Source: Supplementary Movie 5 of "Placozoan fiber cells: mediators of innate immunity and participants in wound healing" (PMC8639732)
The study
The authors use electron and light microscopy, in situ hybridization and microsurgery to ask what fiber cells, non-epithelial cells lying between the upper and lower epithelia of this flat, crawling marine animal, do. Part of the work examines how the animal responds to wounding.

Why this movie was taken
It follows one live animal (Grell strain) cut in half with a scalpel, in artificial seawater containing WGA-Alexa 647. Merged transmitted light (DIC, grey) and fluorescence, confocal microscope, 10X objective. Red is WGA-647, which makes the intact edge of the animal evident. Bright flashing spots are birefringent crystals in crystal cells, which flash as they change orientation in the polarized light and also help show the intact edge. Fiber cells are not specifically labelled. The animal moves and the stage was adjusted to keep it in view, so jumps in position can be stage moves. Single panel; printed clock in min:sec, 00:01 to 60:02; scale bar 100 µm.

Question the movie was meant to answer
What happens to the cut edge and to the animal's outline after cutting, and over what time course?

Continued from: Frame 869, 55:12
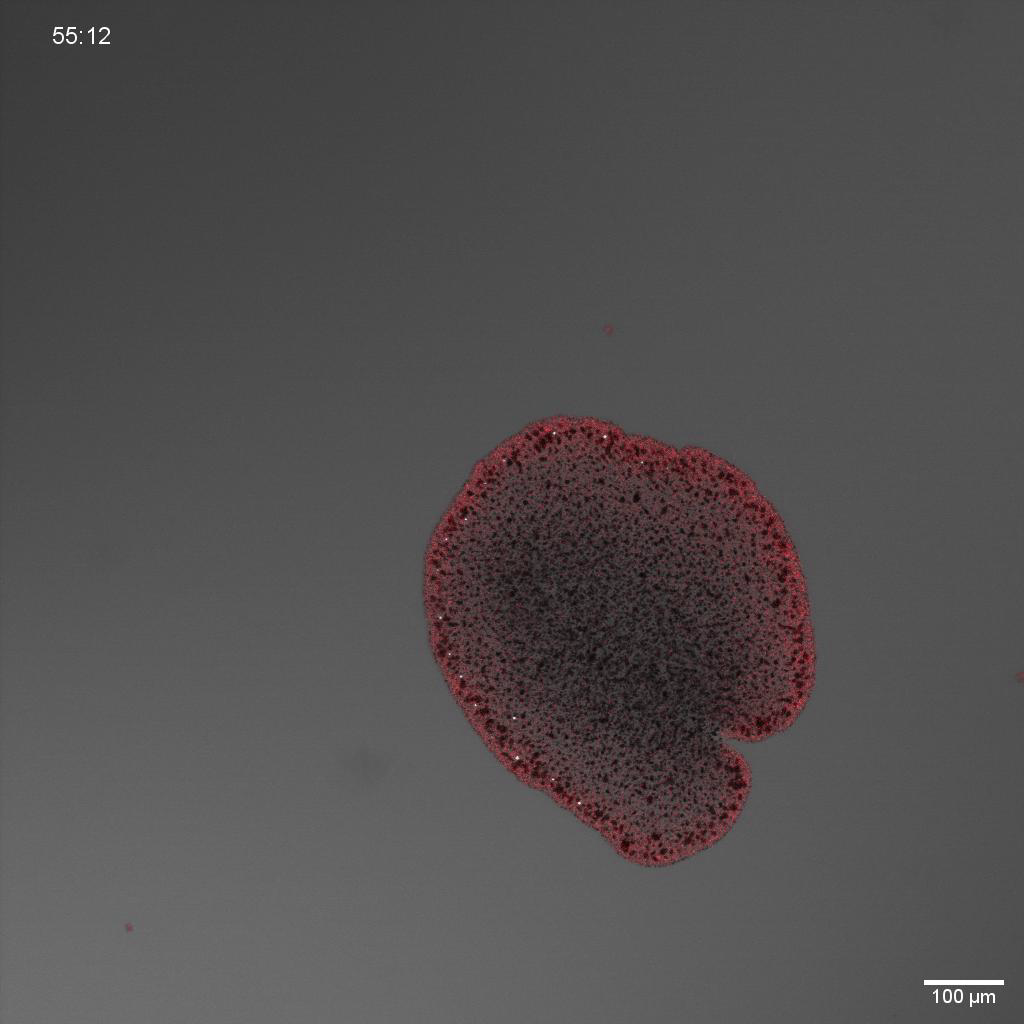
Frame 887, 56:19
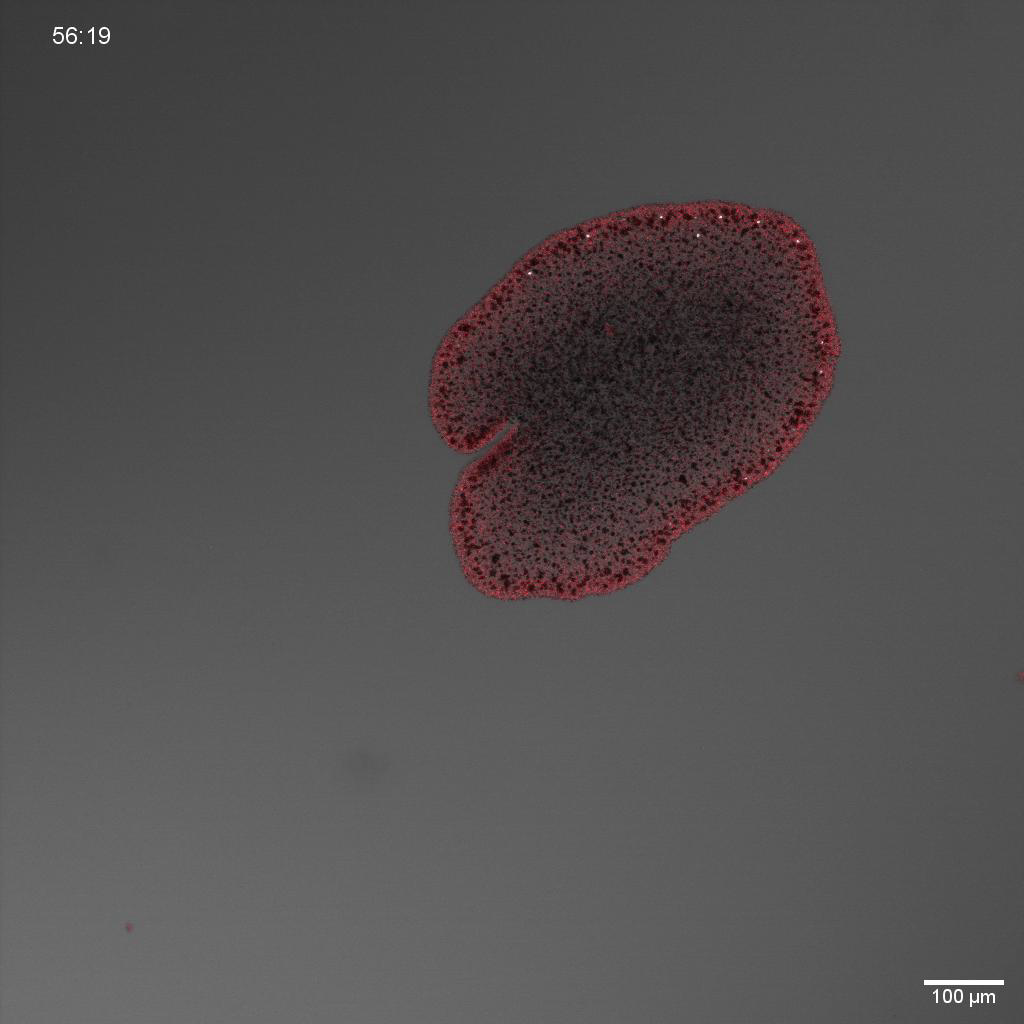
The half-animal spins through about one and a third turns in just over a minute, yet its wound stays gathered at one point throughout. The same cleft can be followed around the circuit: it was a narrow slit at 55:27, opened to a V at 55:34 and 55:42, and was a slit again by 56:12. Even in the V, the WGA-poor tip spanned only about 20–30 µm. It is roughly 15–20 µm now, at the end of a cleft nearly 70 µm deep lined by WGA-bearing native rim.

Fixed debris shows that the animal also glided about 300 µm, so lower-epithelial cilia are probably both turning and carrying it. The corners and step this put in the native rim at 55:27–55:42 smoothed out within about half a minute, while the wound notch persisted. At 55:42 a band of dark tissue ran inward from the tip, consistent with inward puckering under tension. The body did not lengthen as far as at 48:12, so this is a weaker test of the margin. The parts that separate are the two stretches of native rim; whether the cut edges between them have sealed is unproven.

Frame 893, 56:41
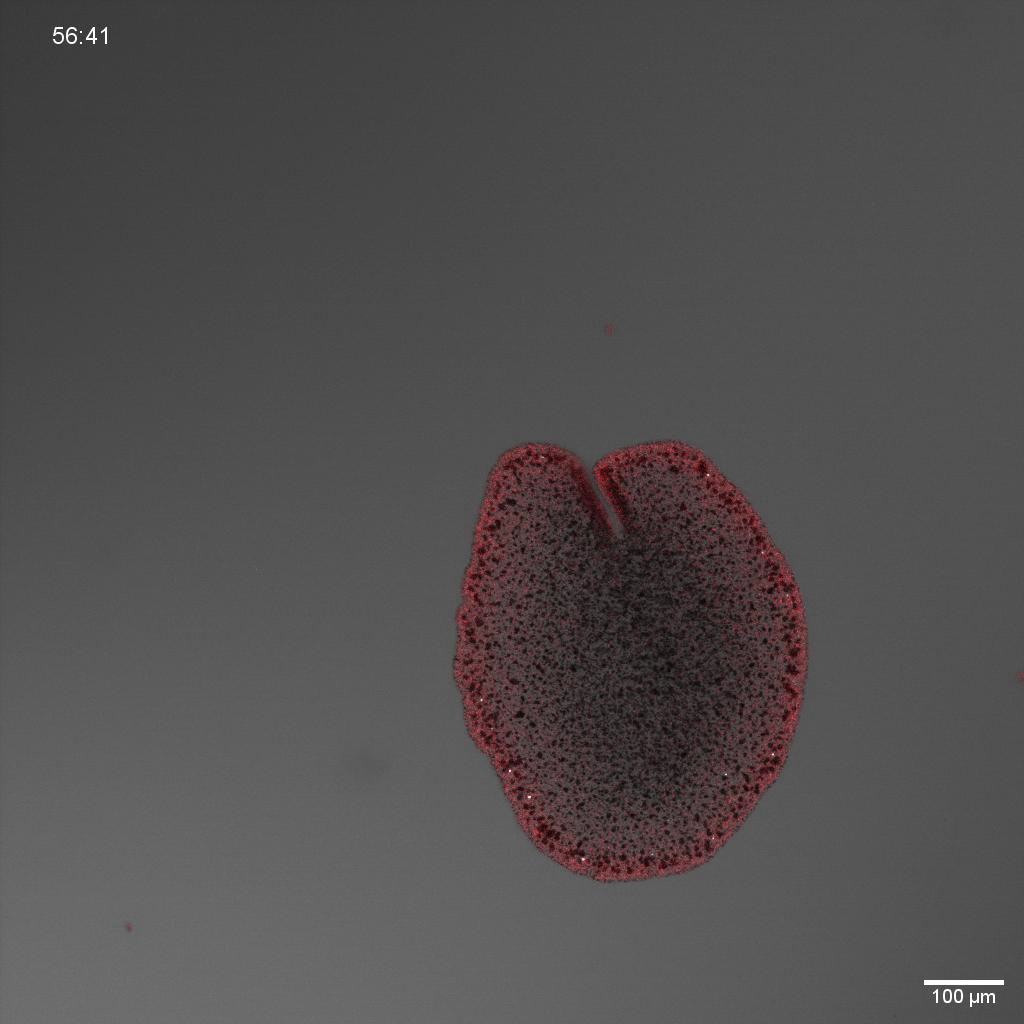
The half-animal opens and re-closes its wound cleft within about 15 seconds while swinging roughly a quarter turn and gliding about 300 µm past fixed debris. The cleft parted into a V at 56:27, was a narrow slit again by 56:34, and its walls now lie nearly parallel along a depth of about 90 µm. Lower-epithelial cilia probably supply both the turn and the travel, with uneven traction helping to bend the sheet.

Even in the V, the WGA-poor tip stayed about 20–25 µm across, and it is about 20 µm now, so this cycle moved the horns without visibly stretching the wound. That fits a lastingly contracted margin, although the body was never strongly elongated. The cleft's greater depth reflects more native rim folded inward, not a longer wound. Its walls carry intense WGA and one is blurred, probably rim tilted out of the focal plane. A pale gap still separates them, but apposed native rims part like this all through the recording, so the gap does not tell us whether the cut edges at the tip have joined.

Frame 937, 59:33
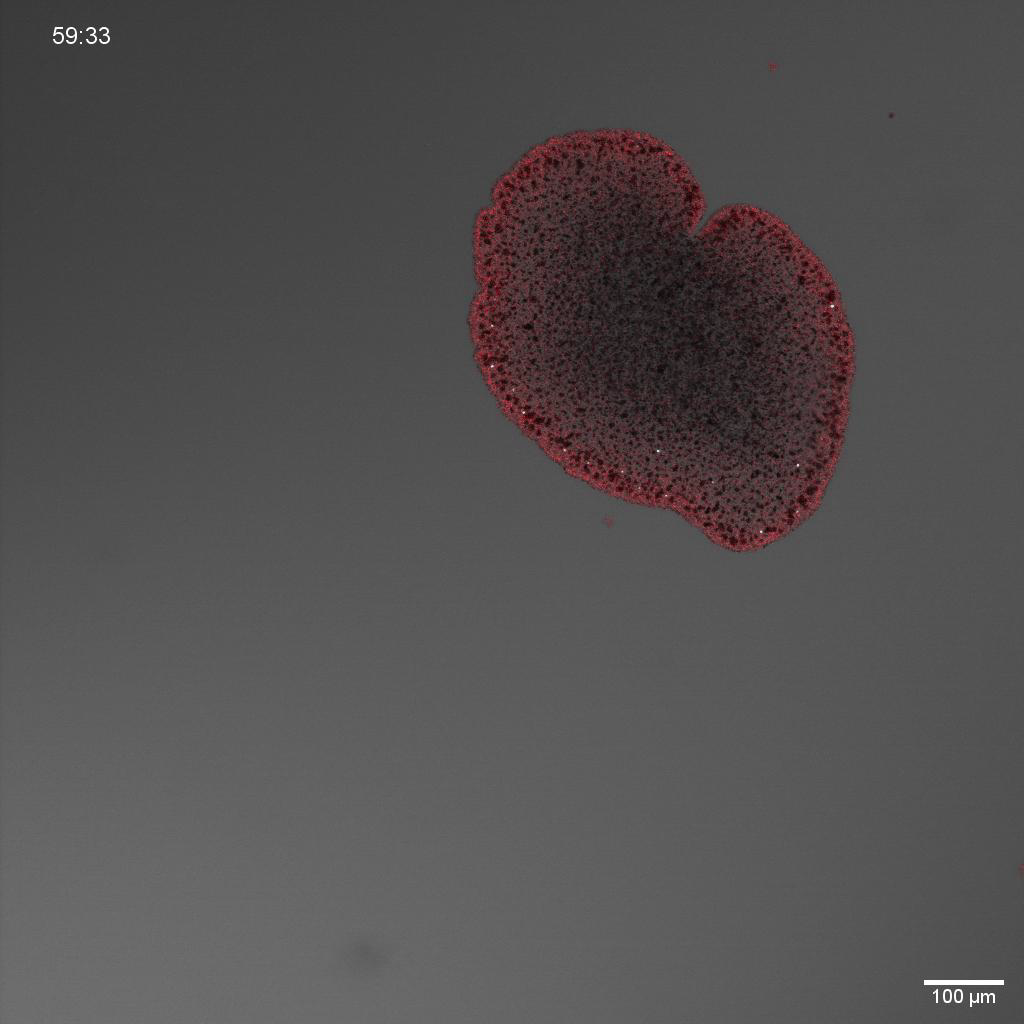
The half-animal spreads its horns almost as wide as before, yet almost no cut margin now shows between them. At 58:03 the body lengthened to roughly 665 µm and the cleft opened to about a right angle, but the two WGA-rich rims came within about 10–20 µm of each other at the apex. At 48:27 a body of similar length left about 50 µm of WGA-poor edge, with dark bodies protruding. None protrude here, so the wound is probably close to closed. By 58:29 the horns had folded back around a slit, and the wound is now a point at the end of a short cleft.

Dark tissue still runs from the interior to that point, consistent with sustained inward puckering by unlabelled cells. The animal also reversed its spin: it turned clockwise as viewed through about one and a third turns to 57:48, then counterclockwise through about one and a quarter by 59:33, while gliding past fixed debris. Ciliary traction probably supplied both, with its balance across the sheet shifting. Pleats in the native rim shifted as it moved. After nearly an hour the body is compact but still notched. The native-rim walls of the notch still part, which does not bear on the cut edges; whether the epithelia there have sealed is not resolved.

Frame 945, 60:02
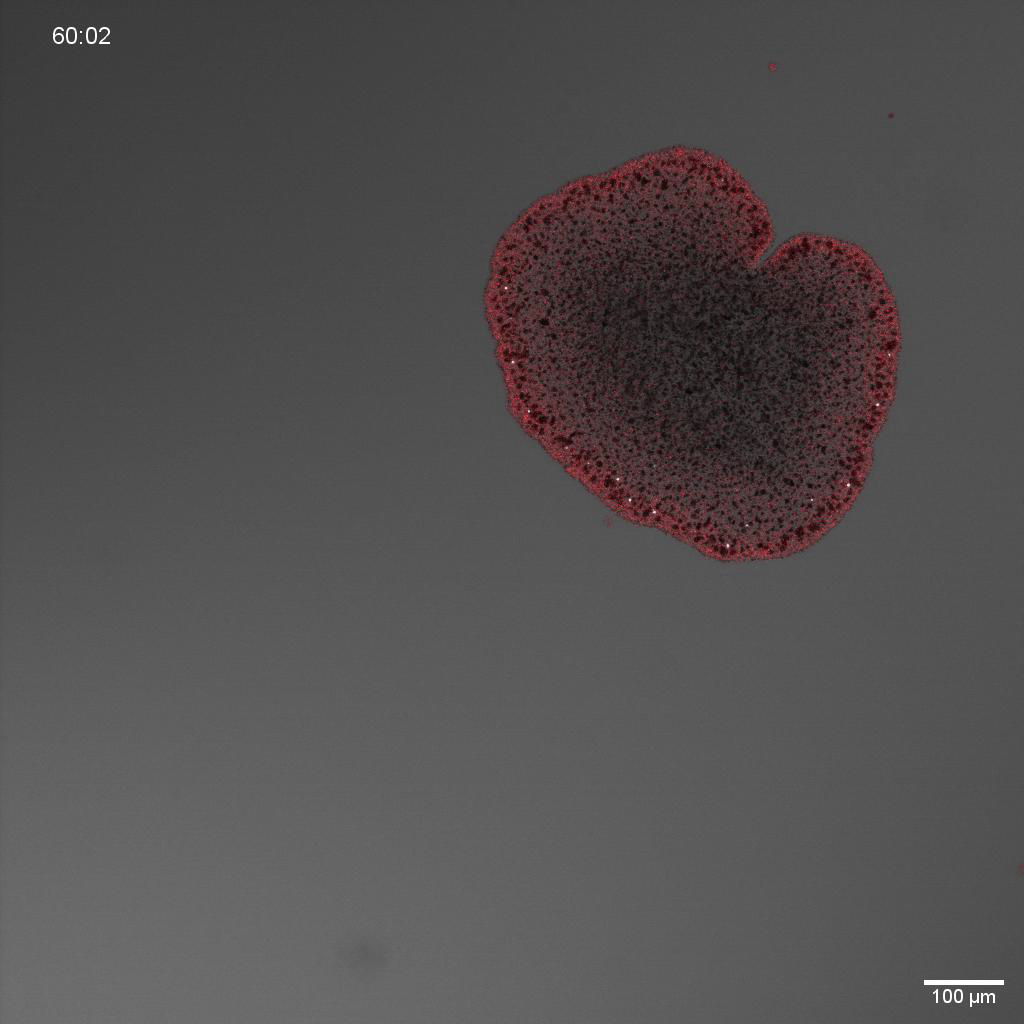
The half-animal ends the hour compact, with its old rim continuous almost all the way round and a small notch where the wound was. At 59:47 the body stretched to about 600 µm and the cleft opened to a short V, yet the WGA-rich rims nearly met at the apex, leaving no more than about 10–15 µm. By 60:02 the body had recoiled to about 520 µm in both directions, and the cleft had closed to a slit some 50–60 µm deep. Pleats in the native rim flattened as it did so, while the notch persisted.

Over the hour, a cut margin of about 800 µm at 00:24 and 500 µm at 06:17–06:25 has shrunk to a point, and no dark bodies protrude at the apex as they did at 48:12. The half-animal has therefore regained a rounded shape mainly by drawing the ends of its old rim together, with no visible growth of new rim along the cut. Sustained contraction is the likely cause; fiber cells, reported elsewhere to be contractile (PMC6737977), are plausible contributors, but they and the epithelia are unlabelled. The remaining cut edges have probably joined, since spreading the horns no longer exposes a margin. The gap that still opens lies between stretches of native rim. Whether the upper and lower epithelia are sealed at that point is below what this movie resolves.

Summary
The half-animal closes its wound mainly by shortening the cut margin and drawing the ends of its old rim together, while it keeps gliding, turning and folding. At 00:24 it is a crescent with a broad WGA band on the native rim and about 800 µm of WGA-poor cut edge. Folding repeatedly brings the horns together and reopens them, so early closure is partly posture. Lengths in stretched or open postures nevertheless fall: about 500 µm around 06:17–06:25, 210–230 µm at 17:45, 150–170 µm at 22:24, 80–100 µm at 25:30–26:00, 50–75 µm at 33:19 and about 20 µm at 35:40. The margin reopens to about 70 µm at 48:12, then shows only 30–45 µm at 50:33 in a longer body, and about 10–20 µm at 58:03.

By 60:02 the WGA-rich rims nearly meet at the base of a small notch, and spreading the horns no longer exposes a cut margin. Sustained contraction probably drives this, with lower-epithelial cilia moving the body. Fiber cells may contribute, but they are unlabelled here.

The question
The movie answers most of it. The cut margin shrinks to a point within an hour, and native rim comes to form nearly the whole outline. Most of the shortening occurs in the first 26 minutes and continues to about 36 minutes, with reversals of seconds to minutes throughout and one clear late reopening at 47–48 minutes. The outline rounds up sooner: it is nearly circular apart from the cleft by about 25–30 minutes, then fluctuates with posture without becoming rounder. The crescent at 00:24, the straight postures at 17:45 and 22:24, the puckered notch at 36:03, the stretch at 50:33 and the short V at 59:47 show the sequence. At the end the cut edges have probably joined, leaving a notch. The cleft walls that still part are native rim, so their separation is not evidence against this. The movie does not show exactly when the edges join, whether the upper and lower epithelia seal there, or which cells pull.

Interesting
First, the wound margin recoils within seconds (22:24–22:47) but shortens lastingly over tens of minutes. This could mean fast elasticity or contraction plus slower remodelling that ratchets the length. I am fairly confident of the shortening, because bodies of similar length show less and less margin; the mechanism is a guess. Laser cuts across the margin, actomyosin inhibitors and F-actin staining would test it.

Second, native rim buckles deeply but smooths within seconds to about a minute, while the wound notch survives every posture. The wound may be locally stiffer or under sustained tension. The contrast is clear; the mechanism is a guess. Local recoil or micropipette stiffness measurements at both sites would help.

Third, overlapping native rims separate without adhering (11:56, 25:15–25:30), while the cut edges seem to join. Intact rim may resist fusion that wounded edges allow. Dark inclusion-bearing bodies crowd the wound and protrude at 48:12 but not at the end; they may gather there or simply be exposed by the cut. The separation is well supported; the joining and the cell gathering are less certain. Live tracking of labelled interior cells, and electron microscopy of touching rims and the notch, could decide.

